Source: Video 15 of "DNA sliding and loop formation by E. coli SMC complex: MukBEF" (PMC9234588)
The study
The author uses purified proteins and TIRF microscopy, with no cells, to examine how MukB, alone or with MukE, MukF and ATP, interacts with DNA. Either the DNA or MukB is fixed to a PEG-coated glass surface.

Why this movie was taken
It belongs to the assay with MukB on the surface. His-tagged MukB is mixed with a 44 kb circular plasmid, then introduced into a flow cell carrying anti-His antibody; the plasmid itself has no surface anchor. The text describes this experiment under buffer flow and laser excitation, with MukB and plasmid but no mention of MukE, MukF or ATP. Green is DNA stained with Sytox orange. Red is probably Cy5-labelled MukB, but the paper does not state this for this movie. It is a single two-colour overlay with a printed clock from 0.0 to 47.3 s, 72 frames, about 0.67 s apart; scale bar 5 µm. Flow direction is not given.

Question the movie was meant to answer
How does circular DNA behave over time on a surface carrying MukB, under flow and laser light?

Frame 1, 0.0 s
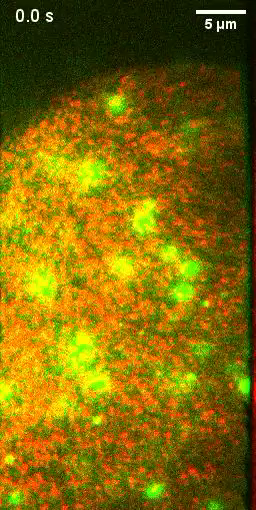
MukB is the SMC subunit of MukBEF, which organises the E. coli chromosome. It is a homodimer with two long coiled-coil arms joined at a hinge, and its ATPase heads normally work with MukF and MukE. Other work shows that MukB alone can bind DNA, condense nicked plasmids and hold loops by hinge contacts (PMC8934648). Here anti-His antibody holds MukB on the glass, so an unanchored 44 kb plasmid can stay under flow only if MukB, or nonspecific sticking, retains it. That circle has a contour of about 15 µm, so a fully extended loop would span roughly 7 µm. The experiment asks whether DNA stays, lets go or slides as flow pulls on it. Laser excitation of Sytox-stained DNA is also known to nick it (PMC10783501), which could relax supercoils.

At the start, the plasmids are compact: Sytox marks discrete clumps about 1–3 µm across, with no clear stretched loops or common direction of extension. They are therefore probably relaxed coils, either held at closely spaced points or simply floating near the glass, and the larger clumps may contain several plasmids. The probable MukB signal forms a dense, grainy lawn across the illuminated surface. Because this lawn is nearly continuous, its overlap with DNA cannot show which MukB molecules are bound, and one frame cannot separate firm capture from transient contact.

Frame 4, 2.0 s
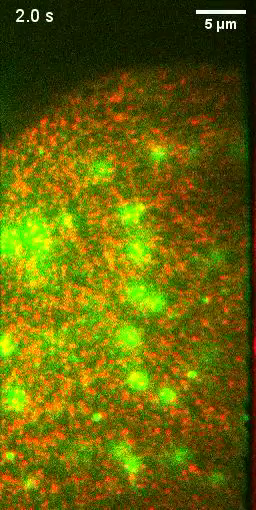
Most of the plasmids are mobile rather than captured. The larger Sytox-stained coils change position and outline from frame to frame, often by a micrometre or more in under a second, and some appear or fade, probably as they move in and out of the thin illuminated layer. Steps of this size are plausible for diffusion of a 44 kb coil, and the 1–3 µm clumps fit loose, fluctuating circles or small groups.

A few small, compact DNA spots keep their arrangement while the large coils move around them. They share one slow shift of about 0.2 µm, far less than the coils move, so stage motion cannot explain the coils. These are the best candidates for DNA held by MukB, although fragments or nonspecific sticking remain possible.

The coils show no clear common drift or stretching, so flow at the surface is probably weak or stopped. The probable MukB lawn stays in place but dims, more likely from Cy5 bleaching than protein loss.

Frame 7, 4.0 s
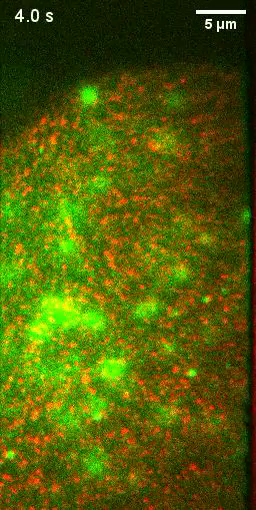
Most plasmids are still passing over the MukB surface without being captured. The coils are so reshuffled between frames that only some can be followed: one compact coil appears near the lawn's edge at 4.0 s with no clear predecessor close by. Coils keep some overlap with their own positions from one frame to the next and show no shared direction, as expected if each diffuses independently by about 1–1.5 µm per 0.67 s and exchanges with solution above. The larger apparent jumps are therefore probably one plasmid leaving the illuminated layer as another enters, rather than flow.

The roughly 7 µm cluster at 4.0 s is probably several coils close together, since only dim, separate DNA lay there 0.7 s before. It is not evidence of MukB bridging.

Against this traffic, several small DNA spots hold their positions throughout, consistent with retention by MukB or nonspecific sticking. The probable MukB lawn fades further into separate, stationary puncta, as expected from bleaching of anchored protein.

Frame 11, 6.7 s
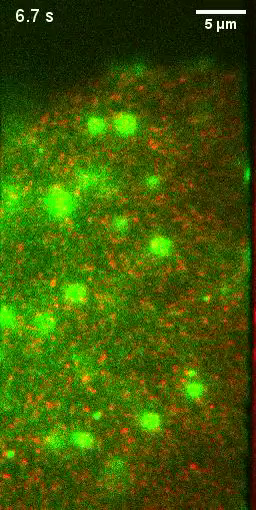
Most plasmids are still free near the MukB surface, with no sign of lasting capture. The 7 µm cluster breaks into separate coils by 4.6 s, which supports several neighbouring plasmids rather than one bridged assembly. The coils in view at 6.7 s are mostly round and about 2 µm across. None is drawn into a loop or tail, as a plasmid held at one point under strong flow should be.

Two coils can tentatively be traced for about 1.3 s, with steps of roughly 0.3–1.6 µm, as diffusion would give. Those pauses are too short to call binding, and larger jumps elsewhere can be exchange with solution, since the coils share no direction.

At least six small DNA spots stay fixed throughout, even when a large coil comes close to one. They are presumably held by MukB or nonspecific sticking, and their size, well under 1 µm, and dimness suggest fragments or a minority of compact plasmids. The probable MukB puncta keep fading in place.

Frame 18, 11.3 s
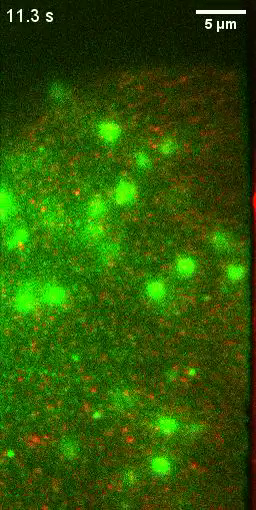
Large plasmids still visit the MukB surface without being captured. Their number near the glass falls sharply between 7.3 and 8.0 s and is high again by 11.3 s, as expected if coils exchange with the solution above rather than accumulate on MukB. Multi-coil groups at 9.3 and 10.6 s do not persist, which again argues against stable bridging.

One coil near the lawn's upper edge can be followed from 10.0 to 11.3 s, moving about 0.4–0.7 µm per frame. That fits free or weakly hindered diffusion, though a brief contact cannot be excluded. No plasmid is drawn into a loop, so any force on the DNA remains undetected.

The same six small DNA spots persist, including a faint one in the upper part of the lawn and one that stands out better only because the MukB lawn around it has faded. No new one is clearly added. Their survival shows stable attachment, but not that MukB provides it. The probable MukB signal continues to fade, consistent with bleaching.

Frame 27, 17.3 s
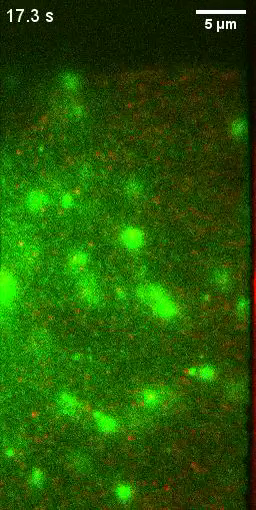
Free plasmids keep meeting the MukB surface and leaving it, but one coil lingers unusually long. A single round coil in mid-lawn stays within about 2 µm from 12.7 to 17.3 s, with steps of about 0.6–1.1 µm. A plasmid diffusing like the rest should wander about 4 µm in that time. Weak or repeated contact with MukB could slow it, but one such pause among so many coils is also possible by chance. By 17.3 s a second mass lies against it, so even its identity is then uncertain.

At 13.3 s a bright group about 4 µm wide lies against one of the small fixed DNA spots. It has shifted about 2 µm by 14.0 s and broken up by 14.6 s, with the spot unchanged, so even this close approach did not lead to visible lasting capture.

Two DNA masses are elongated along a similar diagonal at 17.3 s, but one at 16.0 s lies across it. They are probably neighbouring or fluctuating coils rather than loops stretched by steady flow, and one overlaps a fixed spot, so a brief contact is possible.

The six fixed spots keep their places, and none grows into a large plasmid. The probable MukB signal dims further.

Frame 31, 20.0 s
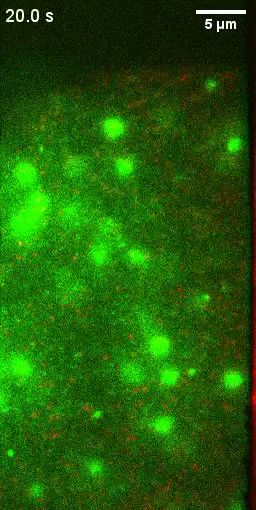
Plasmids keep exchanging between solution and the MukB surface. The upper half of the lawn loses nearly all its distinct coils at 18.6 s and has many again at 19.3 s, so the visits are short.

The best candidate for a slower visit is a coil near the lower edge. If it is one plasmid, it shifts only about 0.9 µm overall from 17.3 to 19.3 s, then is gone at 20.0 s. A weak, transient MukB contact could do this, but so could chance diffusion. Two coils in the upper lawn shift together by about 1.2 µm in the last step, suggesting shared local flow, although one step could be coincidence.

At 20.0 s one coil has a faint extension about 3 µm long, either partly stretched DNA or a neighbour out of focus. The fixed spot overlapped by DNA at 17.3 s is exposed unchanged by 18.0 s, so that encounter left no visible capture. Other fixed spots persist.

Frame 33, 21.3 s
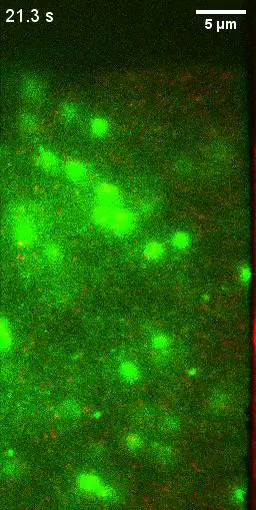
Free plasmids continue to crowd near the MukB surface and separate without visible capture. The coil with a faint extension at 20.0 s is followed at 20.7 s by two distinct blobs about 2 µm apart, so the extension was more likely a neighbouring plasmid than DNA stretched from a MukB contact.

In the upper lawn, two coils lie side by side at 20.7 s and a three-lobed group about 5 µm across occupies that area at 21.3 s. The pair may have been joined by a third coil, but a single frame cannot tell bridging from chance crowding. The diagonal row of coils through this group was absent 0.7 s earlier, so it is not evidence of flow-stretched DNA.

One coil in that row reaches the faint fixed DNA spot in the upper lawn. Its apparent short tail is that spot, which has not moved, so overlap explains the shape; whether the two touch is unresolved. The other fixed spots persist unchanged.

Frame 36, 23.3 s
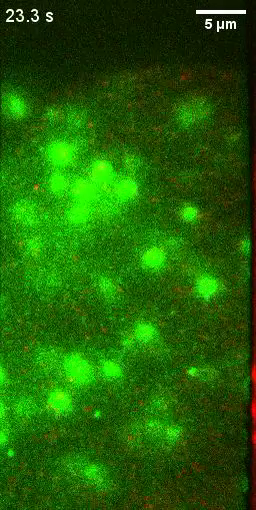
Free plasmids keep gathering over the MukB surface in short-lived groups. The three-lobed group in the upper lawn is replaced by two pairs at 22.0 s and by scattered masses at 22.6 s. At 23.3 s a looser cluster of several coils, about 7 µm across, occupies the same region. This turnover favours crowding over a stable bridged assembly.

One two-lobed mass may be the same pair from 21.3 to 22.6 s, shifting roughly 2 µm. If so, its plasmids moved together without being held to the glass. Because MukB was premixed with the DNA, unanchored MukB could link them, but chance proximity is equally plausible.

Three fixed spots remain plainly visible. Two others are last seen before large coils cover them at 23.3 s. The faint upper-lawn spot is bare and unmoved at 22.0 and 22.6 s, after the coil that touched it at 21.3 s has gone, so that contact left no DNA behind; at 23.3 s crowded coils hide it. A faint halo beside one fixed spot at 23.3 s is probably a passing, defocused coil; a tethered extension would have to persist.

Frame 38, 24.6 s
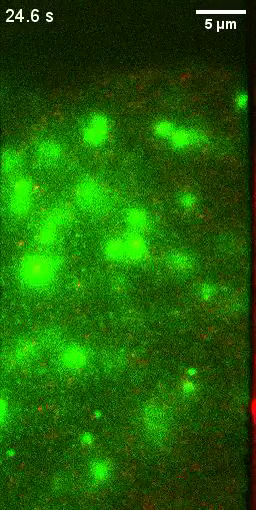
The crowded plasmids again separate without visible capture on MukB. The roughly 7 µm cluster is replaced at 24.0 s by a two-lobed mass about 5 µm across with a separate pair beside it. By 24.6 s only one diffuse coil lies where the mass was, while a three-lobed group occupies the area near the pair. The pair may have shifted 1–2 µm and met a third plasmid, but the reshuffling is too large between frames to show that unanchored MukB links them.

One earlier reading needs reopening. The halo beside a fixed DNA spot may not simply have passed by: a dim coil is still within about 2 µm at 24.0 s, and a brighter, more compact one lies there at 24.6 s. If these are one plasmid, it stayed nearby for 1.3 s, either held weakly or diffusing slowly. It changed sides, and no DNA visibly joins it to the spot, so a tether is unproven.

The three clear fixed spots persist unmoved.

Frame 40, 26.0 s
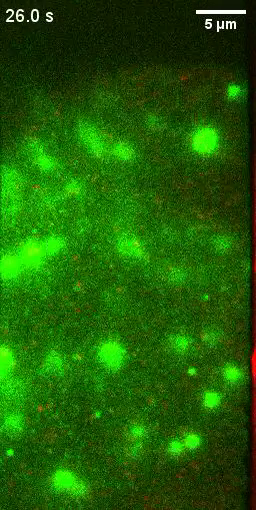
Plasmids still visit the MukB surface without visible capture. The three-lobed group seen at 24.6 s has a similar counterpart, nearly 6 µm across, at 25.3 s, but by 26.0 s only one dim coil lies there. Even if the same plasmids stayed together for 0.7 s, crowding explains that at least as well as MukB bridging.

The possible weak tether loses support: the compact coil beside one fixed DNA spot is gone by 25.3 s, leaving the spot bare and unmoved. The nearest coil is then about 3 µm away, so any contact was brief.

Near the lawn's upper edge, a pair may travel about 3.5 µm together by 25.3 s, which would suggest local flow, but other coils show no matching drift. A round mass lies between their positions at 26.0 s, either the two overlapping or another plasmid.

The three clear fixed spots persist. A fainter one, present since the start, is bare and unmoved from 25.3 to 26.0 s after a coil overlapped it at 24.6 s, so this contact too left no DNA behind.

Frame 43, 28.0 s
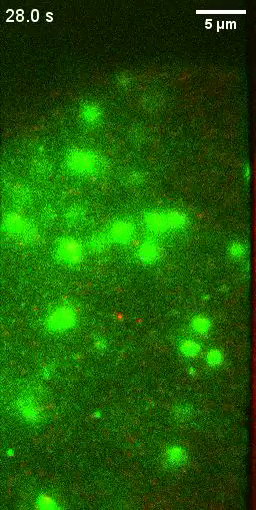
Plasmids continue to come and go over the MukB surface without visible capture. The most informative visit is at one stationary probable MukB punctum: a coil overlaps it at 26.0 s, a similar one lies there at 26.6 s, and only diffuse DNA signal remains by 27.3 s. If it was one plasmid, any contact with that MukB was brief; chance overlap is equally possible, and bleached MukB nearby would be invisible.

By 28.0 s a row of coils more than 10 µm long has gathered around this punctum, largely new since 27.3 s. It exceeds the roughly 7 µm reach of one extended circle, so it must contain several plasmids, but crowding explains it without MukB bridging.

In the lower lawn, two tentatively tracked coils approach each other by under 1 µm each from 26.6 to 27.3 s, which fits diffusion better than shared drift there.

The three clear fixed DNA spots stay put. The fainter one is obscured beside a large coil at 26.6 s and reappears unmoved, so coils pass over retained DNA without adding to it or removing it.

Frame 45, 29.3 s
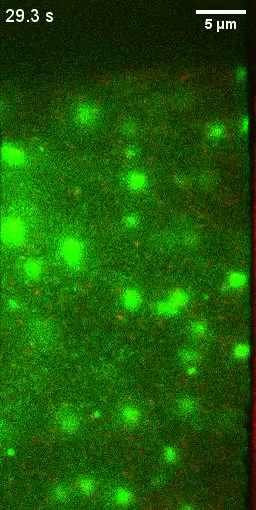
The plasmids again disperse without visible capture on MukB. The row longer than 10 µm has broken up by 28.6 s, leaving scattered coils and one just beside the stationary MukB punctum. By 29.3 s that punctum is clear of large coils. A 0.7 s lifetime favours crowding over a stable bridged assembly.

Two tentatively tracked plasmids behave differently. One at the lawn's side edge moves about 1.2 and then 1.8 µm in the same direction, steps of the size free diffusion gives in this movie. Another near the lower edge shifts only about 0.5–1 µm per step. Uniform drift therefore does not fit both, and chance alone could explain the difference, though weak MukB contact could slow the second.

The three clear fixed DNA spots and the fainter one persist after nearby coils leave. A faint upper-lawn spot also shows at 28.0 s and again at 29.3 s in its usual place, so crowding hides it without releasing it. One dim MukB punctum disappears in place, consistent with bleaching.

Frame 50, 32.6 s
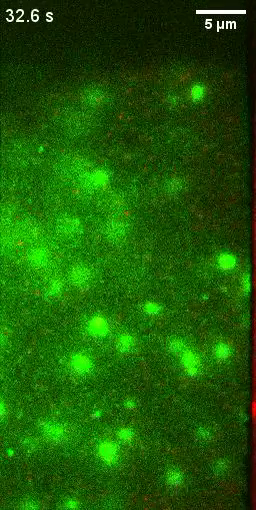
Plasmids still exchange over the MukB surface, and one encounter with retained DNA is still unresolved. A coil reaches one of the clear fixed DNA spots at 32.0 s. At 32.6 s an elongated mass about 3 µm long still covers it, but now extends from its opposite side. The spot could be holding a pivoting plasmid, or different coils could be overlapping there; only a longer stay would favour capture. At another fixed spot, a coil arrives by 30.6 s and has left by 31.3 s without enlarging it.

The best candidate for a slow visit lingers near a probable MukB punctum. If it is one plasmid, it takes steps of about 1–1.5 µm between 30.0 and 32.0 s and ends only about 1 µm from where it began. It dims and brightens along the way, so free diffusion toward and away from the glass explains it without a tether. Three neighbouring coils at 32.0 s then spread apart, which argues against a rigid MukB-linked group.

Five fixed spots keep their places, one of them now covered.

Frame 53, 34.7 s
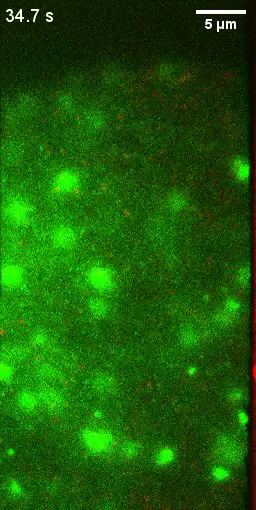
The plasmids still approach retained DNA without joining it. The unresolved encounter from 32.0–32.6 s ends by 33.3 s: the fixed spot is bare, unmoved and no larger, so overlapping coils explain it better than a pivoting, captured plasmid. The same happens at another clear fixed spot, where a large coil covers it at 34.0 s and is gone at 34.7 s. All five fixed spots keep their places, so their DNA is firmly attached, whether by MukB or by sticking.

A group of coils just below that second spot lingers longest. Two coils occupy almost the same sites at 32.6 and 33.3 s, but their relative brightness reverses; by 34.7 s there is one broad mass with a dimmer coil beside it. Weak MukB contacts could slow such a pair, but replacement by neighbours is equally plausible. A roughly 5 µm mass in the upper lawn at 33.3 s disperses by 34.0 s, again favouring crowding over stable bridging.

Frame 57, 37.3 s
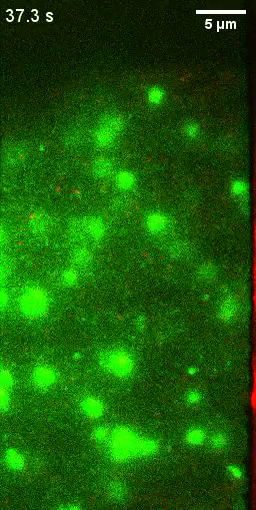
Most plasmids remain uncaptured, and the small retained DNA is unchanged. A faint, compact Sytox spot stands clear from 36.0 to 37.3 s in the lower lawn while large coils move around it. It occupies a site where a fixed spot has sat since the first second, last hidden when coils crossed it from 32.0 s, so it is old retained DNA exposed again rather than a new capture.

A neighbouring coil tests weak contact. If it is one plasmid, it shifts only about 0.5–0.7 µm per frame from 35.3 to 36.7 s, then about 2 µm. Two nearby coils move in broadly the same direction in that last step, suggesting local flow, though diffusion could contribute.

A side-by-side pair changes orientation at 36.0 s and is gone by 36.7 s. The coil group in the lower lawn is the longest-lived so far: coils have occupied this patch since 32.6 s, reaching about 6–7 µm at 37.3 s. Their number and arrangement change every frame, which fits a crowded spot with exchanging members; loose MukB links between some of them cannot be excluded. One clear fixed spot is overlapped at 36.0 s and bare, unchanged, by 36.7 s.

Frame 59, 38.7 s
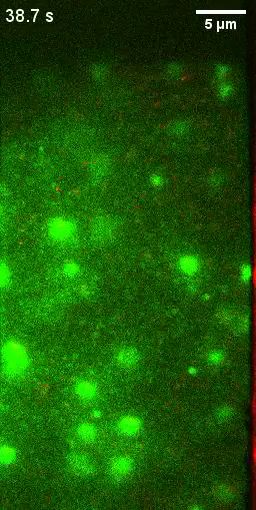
Plasmids remain free over the MukB surface, and the long-lived crowd in the lower lawn finally disperses. The 6–7 µm group is replaced at 38.0 s by a mass about 5 µm across with two separate coils in line beside it. By 38.7 s only well-separated coils lie there. After nearly 6 s of constant rearrangement it comes apart within 0.7 s, so crowding explains it better than stable MukB bridging.

One tentatively tracked coil shifts about 0.5 µm, then 1.4 µm, and dims, as expected if it diffuses away from the glass. A slow step alone is therefore weak evidence for MukB contact.

Small retained DNA shows no new capture. The long-standing faint spot in the lower lawn keeps its place through 38.0 s but is barely detectable at 38.7 s; defocus, bleaching or release could explain this. A second compact spot stands clear at 38.7 s as the large mass leaves, and it is one of the bright fixed spots seen from the start, merely uncovered. The other older fixed spots persist unmoved.

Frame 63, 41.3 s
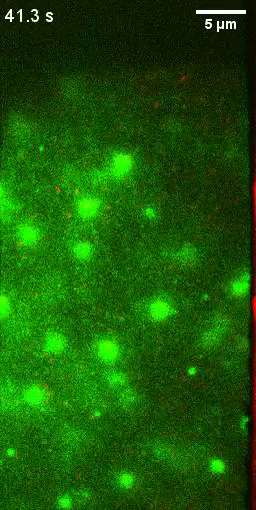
Plasmids remain uncaptured, but one group over the MukB surface lingers longer than most. A mass roughly 3 µm across in the lower lawn, at the side edge, shifts only about 0.5–1.4 µm per step from 38.7 to 40.0 s. At 40.7 s two coils about 2.5 µm apart lie there, and by 41.3 s the site is empty. If these were the same plasmids, they stayed close and then parted; weak MukB links could slow them, but crowding or replacement by neighbours is equally possible.

Another coil, at the opposite edge, stays within about 1.6 µm from 38.7 to 40.7 s, but its back-and-forth steps fit diffusion without a tether.

Two of the long-standing fixed DNA spots pass the same test again. One in the lower lawn is covered by a coil at 40.0 s and bare, unmoved, by 40.7 s. Another, where two coils lay at 39.3 s, is uncovered at 40.0 s and holds still to 41.3 s. Neither gained DNA, so both encounters left nothing behind. The other clear spots, including the faint upper-lawn one, keep their places.

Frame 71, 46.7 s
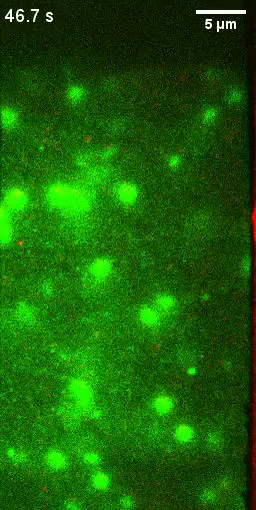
The plasmids still visit the MukB surface without visible capture, and their groups remain short-lived. Two neighbouring coils in mid-lawn at 42.0 s are followed by a bright mass nearly 4 µm across at 43.3 s, but only dim, scattered coils lie there at 44.0 s. In the upper lawn, bright masses occupy nearly the same patch from 44.7 to 46.7 s, but the large mass there shifts by 1–3 µm and changes shape each frame, ending elongated. Crowding with exchange explains this better than a bridged assembly fixed to MukB.

Any flow is at most local. From 46.0 to 46.7 s three lower-lawn coils tentatively shift about 2–2.5 µm in one direction, but two in the upper lawn share a different shift of about 1.8 µm, another barely moves, and the coils as a whole show no net displacement.

Five small DNA spots remain fixed, one now with a coil touching or overlapping it. After 46.7 s, no plasmid has visibly stretched into a held loop, so laser-induced opening or cutting cannot be judged from coil shape.

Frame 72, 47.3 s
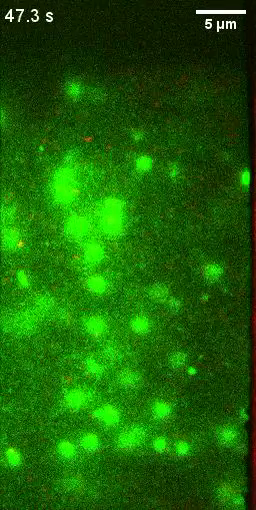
[clock 47.3 s] The movie ends with most plasmids still free above the MukB surface. The elongated upper-lawn mass did not last: a loose column of coils about 13 µm long now crosses its area. No single 44 kb circle could span that, so it contains several plasmids, and crowding explains it without bridging. A coil now touches the stationary probable MukB punctum, but one frame cannot show binding.

The flow hint weakens: among tentatively tracked lower-lawn coils, two shift about 1.5 µm in opposite directions and others about 0.5 µm, as diffusion would give. A mid-lawn pair probably separates from about 2 to 4 µm apart.

Three small fixed DNA spots remain plainly unmoved; another is still overlapped by a coil.

Over 47 s, large circles make brief visits without visible accumulation, stretched loops or lasting capture, while a few small DNA pieces stay attached. This does not show that MukB cannot bind DNA: weak contacts, MukB carried on free plasmids, and inactive anchored protein remain possible. Laser damage is untested here.

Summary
MukB is the SMC subunit of the *E. coli* chromosome-organising complex. Here antibody should hold it on glass, where its DNA contacts could retain an unanchored 44 kb plasmid. Most plasmids were not retained. From 0 to 47.3 s, Sytox-stained coils, typically about 1.8 µm wide, moved, appeared and vanished. Their spread fits diffusion at roughly 0.8 µm²/s with exchange into solution, and the population showed no net drift. Bright coils in view fluctuated between about 12 and 31 and were most numerous at the end, but as a changing population.

Most groups broke up within a few frames, including a 7 µm group at 4.0 s and a row over 10 µm at 28.0 s. One crowd in the lower lawn lasted from 32.6 to 38.0 s, rearranging every frame, then dispersed by 38.7 s. Crowding explains these without stable MukB bridges. Six compact DNA spots kept their arrangement throughout, apart from a common shift of about 0.5 µm, mostly in the first 10 s, probably the stage. The probable MukB signal faded largely by 17.3 s, most likely through bleaching.

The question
The movie answers the question partly. Large circular plasmids remain mobile over the MukB surface, without visible lasting capture or stretching into loops. Fixed spots show this best: one covered at 32.0–32.6 s is bare and unchanged by 33.3 s, and another covered at 34.0 s is bare at 34.7 s. Another movie of the study with the same layout (video 16) shows what held DNA looks like: compact masses about 1.1 µm across stay put for 20 s, and about 80% carry a matching probable MukB signal. I do not know how its conditions differ.

Steady flow along the surface was too weak to detect, below roughly 0.3 µm/s on average, so the response to flow was not tested. Laser nicking or cutting cannot be judged from these coils; in videos 17 and 18 extended, held DNA does lose its connection. Weak binding is not excluded. In published pull-downs, His-tagged MukB alone retrieved only 4.6% of closed circular DNA after a high-salt wash (PMC4937444).

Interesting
1. Six small DNA spots persist while large plasmids leave. Only one shows MukB signal at the offset seen for held DNA in video 16, so most are probably fragments or compact plasmids stuck to the surface; bleached or unlabelled MukB remains possible. Their attachment is nearly certain; its cause is not. Surfaces lacking MukB or antibody, a high-salt wash, and calibrated DNA lengths would separate these.

2. One coil stayed within about 2 µm from 12.7 to 17.3 s, where free diffusion predicts about 4 µm of wandering. Weak MukB contact could slow it, or MukB carried on the plasmid could bind the surface antibody briefly. Confidence is low, because simulated free coils produce up to about one such pause per movie. Dwell times at millisecond resolution, across MukB densities and salt concentrations, would distinguish these.

3. Some neighbouring plasmids may travel together, as a two-lobed mass did at 21.3–22.6 s. Because MukB was premixed with DNA, unanchored MukB could link plasmids loosely; multimeric or catenated plasmids are alternatives. Confidence is low. Faster imaging of dilute plasmids with and without MukB, plus gel analysis of the plasmid preparation, would test this.

